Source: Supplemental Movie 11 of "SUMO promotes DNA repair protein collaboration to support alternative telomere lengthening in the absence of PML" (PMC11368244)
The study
The authors use human U2OS osteosarcoma cells, which maintain telomeres by the ALT pathway, with the PML gene knocked out so that they lack PML bodies. They use a chemical dimerizer to bring chosen proteins together in living cells and follow them by microscopy.

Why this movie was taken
It tests the repair protein Rad51AP1 away from telomeres. Rad51AP1 is fused to mCherry and eDHFR; HOtag3, a synthetic hexamer that raises the number of interactions between molecules, is fused to GFP and 3xHalo. The dimerizer (TFH) links eDHFR to Halo and was added after the first time point. Left: composite, Rad51AP1 magenta and HOtag3 green; middle: mCh-eDHFR-Rad51AP1 alone; right: 3xHalo-GFP-HOtag3 alone. Spinning-disk confocal, 100× objective, one frame about every 5 min; the printed clock runs from 0.184 to 150.223 min. Scale bars 5 µm.

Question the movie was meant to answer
How are Rad51AP1 and HOtag3 distributed in the cell before and after the dimerizer is added, and does this change over time?

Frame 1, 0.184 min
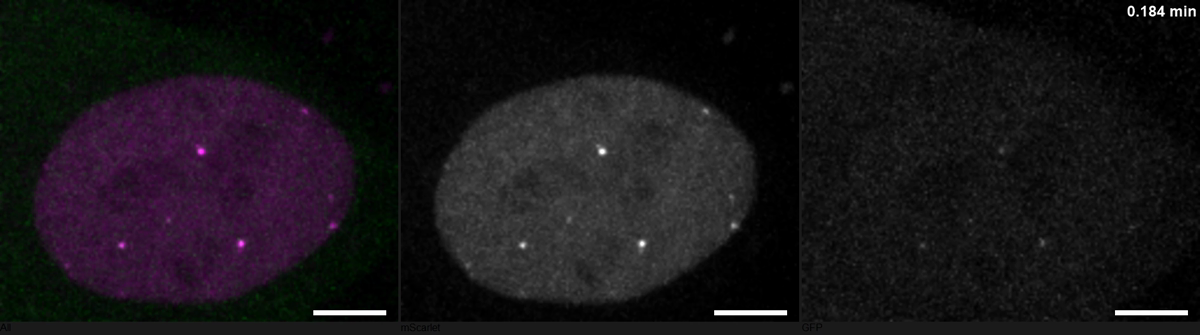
Rad51AP1 is a DNA-binding partner of the recombinase RAD51. Other work shows that it promotes strand invasion during homologous recombination, the process ALT cells use to copy telomeres from other telomeric DNA, and that it engages the SUMO pathway. This U2OS cell lacks PML, and therefore the PML bodies where ALT telomeres normally gather with repair factors. The experiment asks what Rad51AP1 does when its valency is raised: TFH will bridge eDHFR on Rad51AP1 to Halo on the HOtag3 hexamer, so each hexamer could carry many Rad51AP1 copies. If these bind one another, or shared partners such as SUMOylated proteins or DNA, strongly enough, they could condense without being tethered to telomeres.

Before dimerizer, the two proteins occupy largely separate distributions. Rad51AP1 is nuclear and mostly dispersed through the nucleoplasm, thinner in a few patches that are probably nucleoli, with a handful of compact foci, some near the nuclear edge. These could be ALT telomeres or other repair sites, but no telomere marker is present to tell. HOtag3 is dim and spread through cytoplasm and nucleus, so hexamerization alone has not produced large assemblies. Its faint spots at the brightest Rad51AP1 foci may be mCherry bleed-through or slight association.

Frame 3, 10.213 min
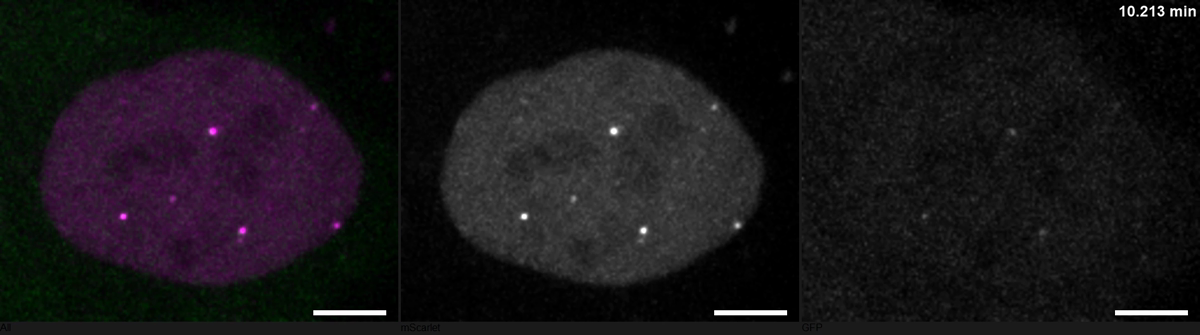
Ten minutes in, and after TFH was added, Rad51AP1 and HOtag3 have not visibly reorganised together. Rad51AP1 keeps the foci it had before dimerizer, with no clear new ones, and much of it remains dispersed in the nucleoplasm. Several existing foci, including the small central one, look somewhat brighter and more compact. This could be early Rad51AP1 accumulation where it was already concentrated, but a small focus shift could do the same as the nucleus moves and changes outline. The faint satellite beside the brightest focus is no longer resolved; it may have merged or left the plane.

HOtag3 stays dim and diffuse, and its weak spots at the brightest foci show no sustained gain. Bridging may therefore still be limited by TFH entry or by scarce HOtag3. Some linked complexes could already exist unseen, since dimerization alone need not produce condensates.

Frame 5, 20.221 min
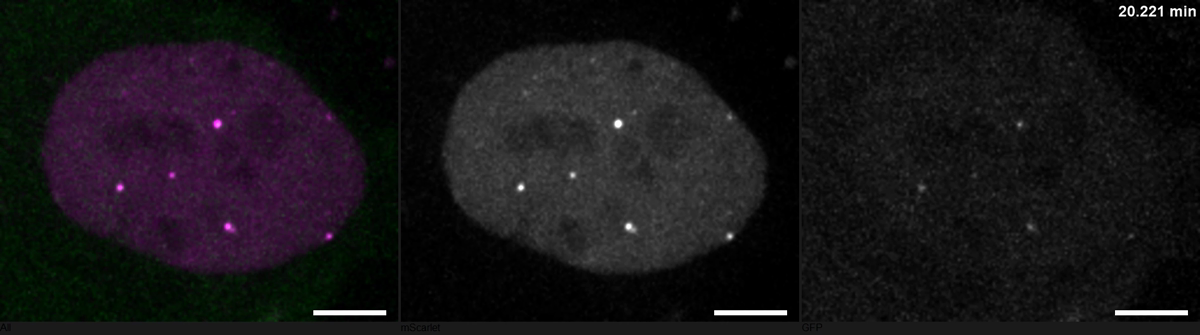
HOtag3 now seems to be starting to join Rad51AP1 at the sites Rad51AP1 already occupied. Its spots at the three brightest foci are slightly clearer than at 10 min, and a faint one may coincide with the focus at the nuclear edge. The gain is small and uneven, as one spot nearly faded at 15 min, so bleed-through or focus could still contribute. If real, TFH is probably recruiting hexamers first where local Rad51AP1, and so eDHFR, is most concentrated.

Rad51AP1 itself has not nucleated clear new condensates. The small central focus has strengthened, while a weak one at the opposite nuclear edge has dimmed. One bright focus and its faint neighbour are now touching, though fusion is not established. The foci turn with the nucleus as it rotates slightly, as expected if chromatin anchors them. The persistent nucleoplasmic pool suggests that effective valency is still too low for widespread condensation.

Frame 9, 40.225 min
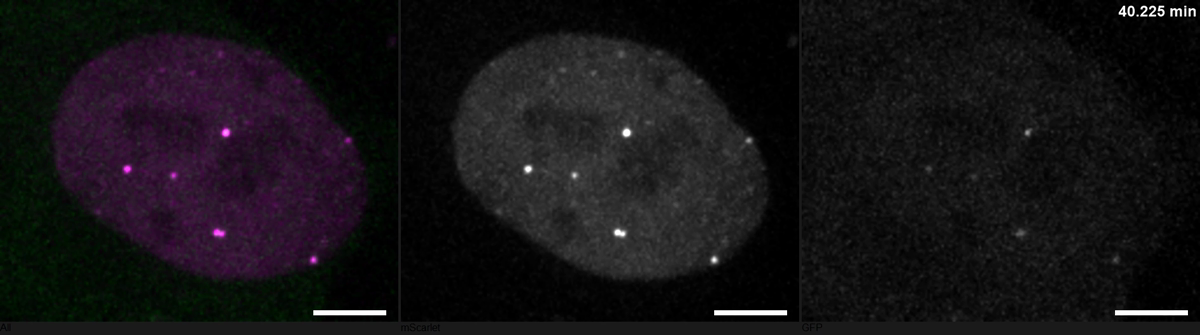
Raising Rad51AP1's valency has still not driven widespread condensation at 40 min, but some of its existing sites are slowly gaining protein. The focus at the nuclear edge is about a third brighter than at 20 min, another strong focus is also brighter, and the faint member of the touching pair has become a strong one. The small central focus does not gain. Dispersed Rad51AP1 is roughly a tenth dimmer than at 20 min; the few small foci hold too little of it to explain that, so bleaching or a changed focal plane is more likely than transfer.

HOtag3 rises modestly at the brightest focus but falls at another, so overall it follows Rad51AP1 rather than adding to it, and bleed-through remains possible.

The touching pair has not fused: its two foci separate, briefly look like one, then reappear side by side. Liquid droplets in contact would often coalesce over this time, so these are more likely distinct chromatin-bound sites, perhaps ALT telomeres, overlapping in depth. The other foci turn with the nucleus, which has now rotated about 30 degrees since the start.

Dimerizers of this type usually act within minutes, so slow TFH entry is a less likely explanation. Scarce HOtag3 or weak Rad51AP1 interactions fit better, though this movie cannot confirm that bridging occurred.

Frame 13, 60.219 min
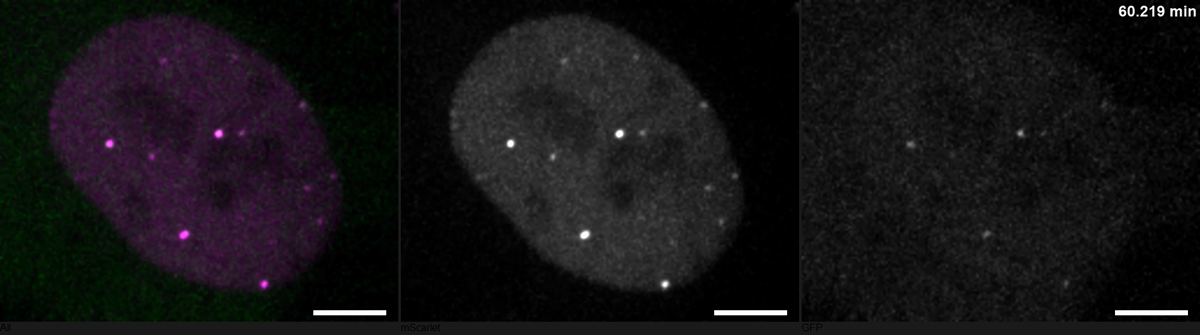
Rad51AP1 still has not condensed widely an hour in, but it keeps building up at selected sites. The focus at the nuclear edge is again about a fifth brighter than at 40 min, and more weak sites now last: a faint focus beside the bright central one and two near the nuclear edge persist over several time points, unlike the earlier transient specks. Growth is not general, because the small central focus has dimmed and the brightest one, after a rise to 55 min, falls back. The nucleus has turned about 45 degrees since the start and its dark, probably nucleolar, patches have changed, so some of these sites may simply have entered the plane.

The touching pair stayed resolved until 55 min and is now a single elongated focus. Coalescence is possible, but an earlier apparent merger reversed, so this one needs to last.

HOtag3 marks only the stronger Rad51AP1 foci. Its spot is clearer at one focus where Rad51AP1 is also brighter; that would fit either recruitment by TFH or bleed-through. The nucleoplasmic pool is now nearly a fifth dimmer than before TFH, far more than the few in-plane foci have gained, so bleaching or focus probably accounts for most of it. Most Rad51AP1 is still not in visible assemblies.

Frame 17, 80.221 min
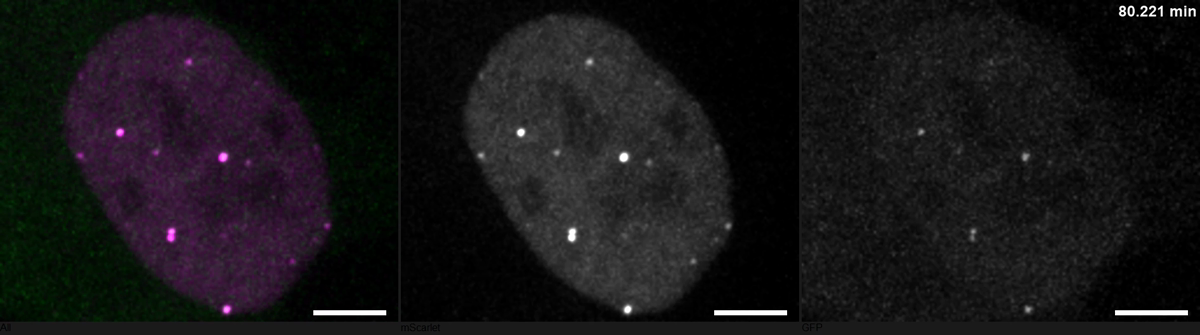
Rad51AP1 is now clearly accumulating at several existing sites, without condensing across the nucleus. Between 60 and 80 min the brightest focus and the one at the nuclear edge each gain roughly half again in brightness, and a weak site near the far end of the nucleus appears brighter, though that one could be coming into focus as the nucleus narrows. The dispersed pool does not fall meanwhile; it partly recovers, so changing focus explains at least some of its earlier dimming.

HOtag3 signal rises at the same foci, more than doubling at the nuclear edge, and resolves into two spots at the touching pair. It stays in about the same proportion to Rad51AP1 as before TFH, so hexamers binding in step with Rad51AP1 and bleed-through both remain possible. Diffuse HOtag3 is also stronger in nucleus and cytoplasm, which bleed-through from nuclear Rad51AP1 cannot explain in the cytoplasm; more hexamer in the plane, perhaps from continued synthesis, could.

The pair that looked like one elongated focus at 60 min becomes nearly round at 65 min, lengthens again and is two touching foci by 80 min, so the possible coalescence in my last note did not hold. The pair's axis also changes differently from the turning of the nucleus, which suggests two neighbouring chromatin sites moving locally, often overlapping in depth. Fusion followed by splitting is possible but less likely.

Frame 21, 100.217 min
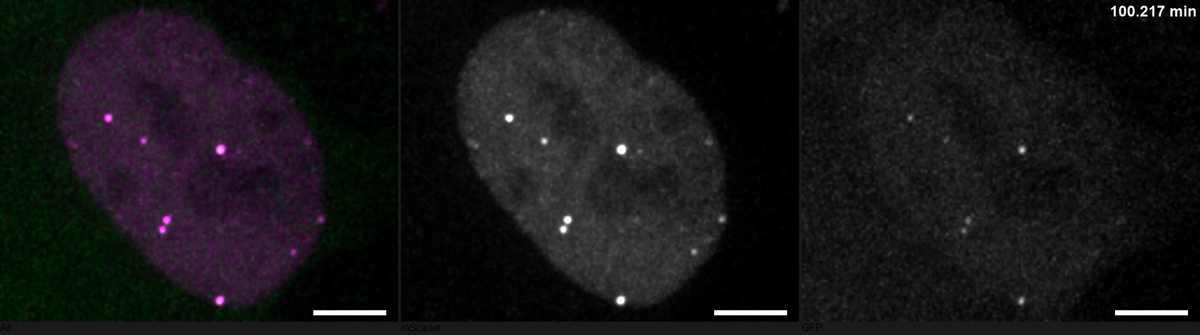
Rad51AP1 still does not condense widely, but it goes on strengthening at individual sites while its paired foci again behave as separate. The brightest focus, the focus at the nuclear edge and the small focus between two brighter ones all become brighter by 90 min and remain above their 80 min level through 100 min. Rad51AP1 may be accumulating there, since three separate sites gain together. However, the focus near one end of the nucleus fades, partly returns and is lost, while the nucleus indents on one side, so movement through the focal plane also affects what is seen.

From 85 min the pair turns while overlapping, then by 95 min the two foci part, and at 100 min a narrow gap remains, with centres about 0.75 µm apart. Splitting of a fused droplet is not excluded, but two chromatin loci moving locally and overlapping in projection explain the repeated contacts better. The nucleus as a whole has nearly stopped rotating, so this turning belongs to the pair.

HOtag3 is clearer at the brightest Rad51AP1 focus from 90 min, where Rad51AP1 rises too, and changes little at the others. At 85 min its spot there lies briefly to one side of Rad51AP1, which pure bleed-through should not do, although movement between channel exposures could. Most of both proteins remains dispersed.

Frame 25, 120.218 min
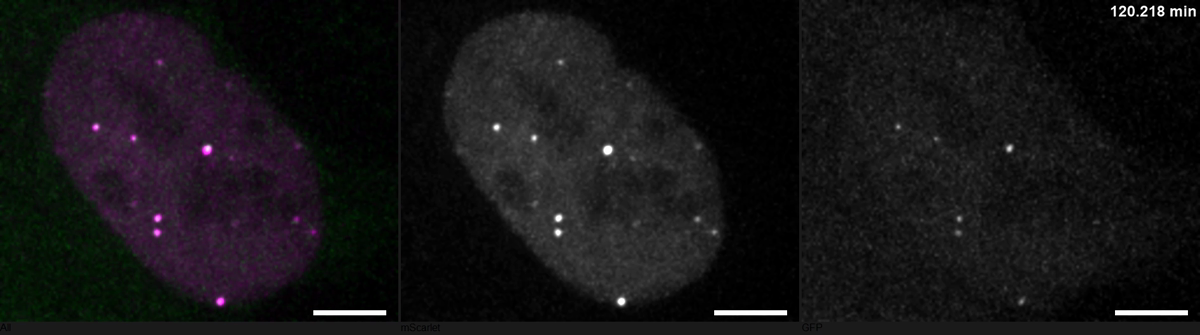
Two hours in, Rad51AP1 remains mostly nucleoplasmic, and its main foci persist as separate sites rather than joining into large condensates. The former touching pair moves clearly apart by 105 min and stays about 1 µm apart through 120 min, while its axis swings more than the nucleus turns. This is the longest clean separation in recent frames and further supports two independently moving loci, probably on chromatin, over one coalescing droplet.

One weak Rad51AP1 focus near the side of the nucleus appears unusually mobile. If it is a single focus, it shifts about 2.6 µm between 100 and 105 min, returns by 115 min, and by 120 min lies about 1.5 µm from another focus at the nuclear edge. Different foci appearing in turn could look the same at five-minute intervals.

The brightest focus is strongest at 115 min, and the small intermediate focus keeps the higher level reached by 90 min apart from a dip at 110 min. A weak site near the indented end persists from 110 min. At 120 min the whole nucleus is slightly dimmer, so the fading of the satellite beside the brightest focus and the drop at one strong focus may be partly focal.

HOtag3 marks the existing Rad51AP1 foci, with one spot on each member of the pair, and rises and dips with them. That is what either attached hexamers or bleed-through would do.

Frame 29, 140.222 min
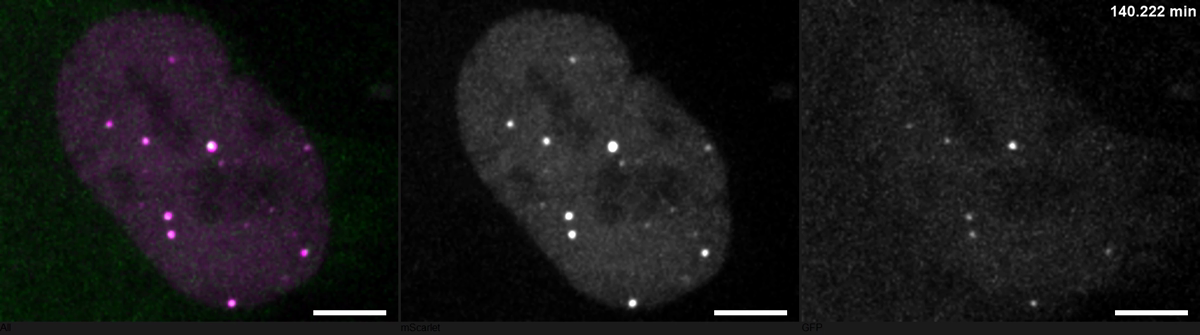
Rad51AP1 gains one bright focus at the side of the nucleus, probably by two weak foci joining, yet still does not condense widely. At 120 min two weak foci lie about 1.5 µm apart near this edge; by 125 min a single strong focus stands close to where one of them was. Its brightness is close to their sum at earlier time points, and neither weak focus is seen separately through 140 min. This fits a merger, such as droplet fusion or clustering of two repair sites, better than a focus drifting into the plane, but the contact itself falls between frames.

The merged focus is unusually mobile if it is one object, shifting about 2 µm along the edge by 130 min and over 3 µm back by 135 min while the other foci move much less. ALT telomeres can make directed movements in other work (reviewed in PMC8064153), but a five-minute interval cannot exclude different foci appearing in turn.

The small intermediate focus roughly doubles, whereas the strong focus nearest to it stays weaker than it was at 115 min, so growth is not uniform. The paired foci remain separate, and satellites near the brightest focus still come and go.

HOtag3 forms a spot on the merged focus and is clearest at the brightest one, again following Rad51AP1. Diffuse HOtag3 is also stronger, while the dispersed Rad51AP1 pool persists.

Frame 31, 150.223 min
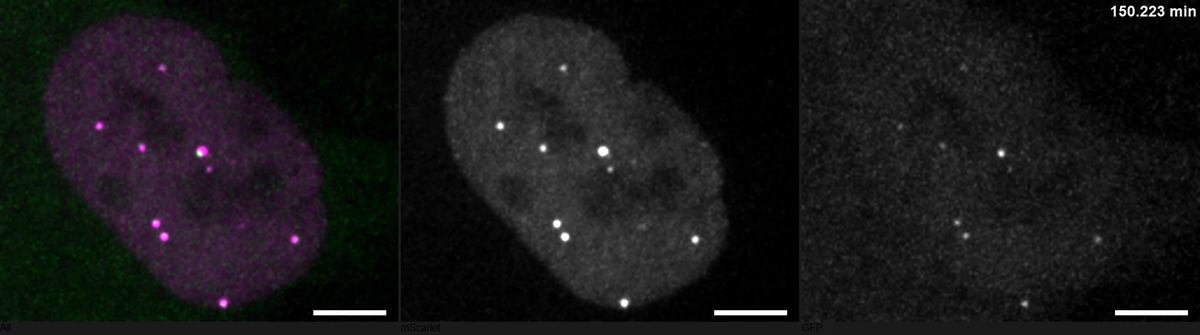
Rad51AP1 ends the movie still mainly as a large nucleoplasmic pool, with no widespread condensation two and a half hours after the start, but its discrete foci are much stronger than before TFH. The brightest and the one at the nuclear edge are now roughly three to four times brighter than at the start. Slow loading of existing sites therefore describes this cell better than no response, although without a vehicle control it cannot be credited to TFH.

In this last interval little changes. The focus at the side of the nucleus is now fairly steady. The paired foci swing and draw slightly closer without joining, the weak site further along that nuclear edge fades, and a second satellite near the brightest focus is seen at 145 min but not at 150 min.

At 145 and 150 min the HOtag3 spot at the brightest focus sits about 0.2 µm to one side of Rad51AP1, as it did briefly at 85 min. Pure bleed-through should coincide, so some HOtag3 may really occupy part of this site. However, this focus also shifts by nearly 1 µm relative to its neighbours between 140 and 145 min, so movement between channel exposures could displace the spots. Most HOtag3 remains diffuse; low hexamer supply, incomplete bridging or weak Rad51AP1 interactions could each explain the limited outcome.

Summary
Rad51AP1 binds DNA and RAD51 and promotes strand exchange in other work (PMC12704761). Here TFH should link it to the HOtag3 hexamer, raising its valency in a nucleus without PML bodies. Before TFH (0.184 min), Rad51AP1 fills the nucleoplasm and marks a few foci, while HOtag3 is diffuse in nucleus and cytoplasm. Over 150 min Rad51AP1 never condenses widely, but it slowly loads a few sites. The brightest focus and the one at the nuclear edge become about three to four times brighter, and a faint member of a pair becomes strong. Growth is uneven: another strong focus rises to about 90 min and then falls back. The foci gain mainly brightness; most remain close to the resolution limit. The nucleoplasmic pool falls by nearly a fifth by 60 min, partly recovers, and ends about an eighth dimmer, far more than the in-plane foci gain, so bleaching and focus probably matter. Diffuse HOtag3 rises by about half in both compartments, mostly after 45 min. One pair of foci touches repeatedly and ends about 1 µm apart, whereas two weak foci at the side of the nucleus probably join between 120 and 125 min.

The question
Partly answered. Before dimerizer, Rad51AP1 is nuclear, mostly dispersed with a few foci, and HOtag3 is diffuse with faint spots at the brightest of them. Afterwards both stay largely dispersed, while Rad51AP1 foci strengthen gradually and HOtag3 signal rises at the same places. The HOtag3 signal keeps roughly the same proportion to Rad51AP1, about a fifth to a quarter on the display scale, from before TFH to the end. Co-recruitment at fixed proportion and bleed-through both predict this, so HOtag3 recruitment is not proven, even at the brightest focus. In the study's parallel HOtag3 movies, BLM forms dozens of foci by 17 min and Rad52 by about an hour, with a falling dispersed pool. Rad51AP1's response in this cell is much weaker, and the BLM movie shows the system can act quickly. One cell, one plane, no telomere marker and no vehicle control leave the cause and site unproven.

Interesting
First, later gain of Rad51AP1 favours sites that existed before TFH, without PML bodies. Existing chromatin-bound Rad51AP1 may seed assembly. In the companion TRF1 movie most TRF1-marked telomeres already carry Rad51AP1 spots in the first frame, so telomeres are plausible sites, though cross-talk there was not excluded. Fairly sure of the growth, unsure of its cause and the sites' identity. Test with a TRF1 or TRF2 marker, z-stacks and vehicle, and with SUMO-binding mutants of Rad51AP1.

Second, Rad51AP1 responds far less than Rad52 or BLM in the parallel movies. It may bind itself or shared SUMOylated partners more weakly, or HOtag3 may be too scarce in this cell. Low confidence between these. Test by comparing many cells at matched expression of both proteins, with single-colour controls to settle bleed-through. HOtag3 lying to one side of the brightest focus at 85, 145 and 150 min may be real or motion between exposures; simultaneous two-channel imaging would tell.

Third, two foci that touch repeatedly end apart, while two weak side foci are replaced by one of about their summed brightness that then may move over 3 µm in five minutes. Chromatin tethering may prevent fusion in one case and allow clustering in the other. Fairly sure the pair is separate at the end, moderately sure of the merger, unsure of the excursion. Test with rapid 3D tracking, a telomere label and RAD51 inhibition.

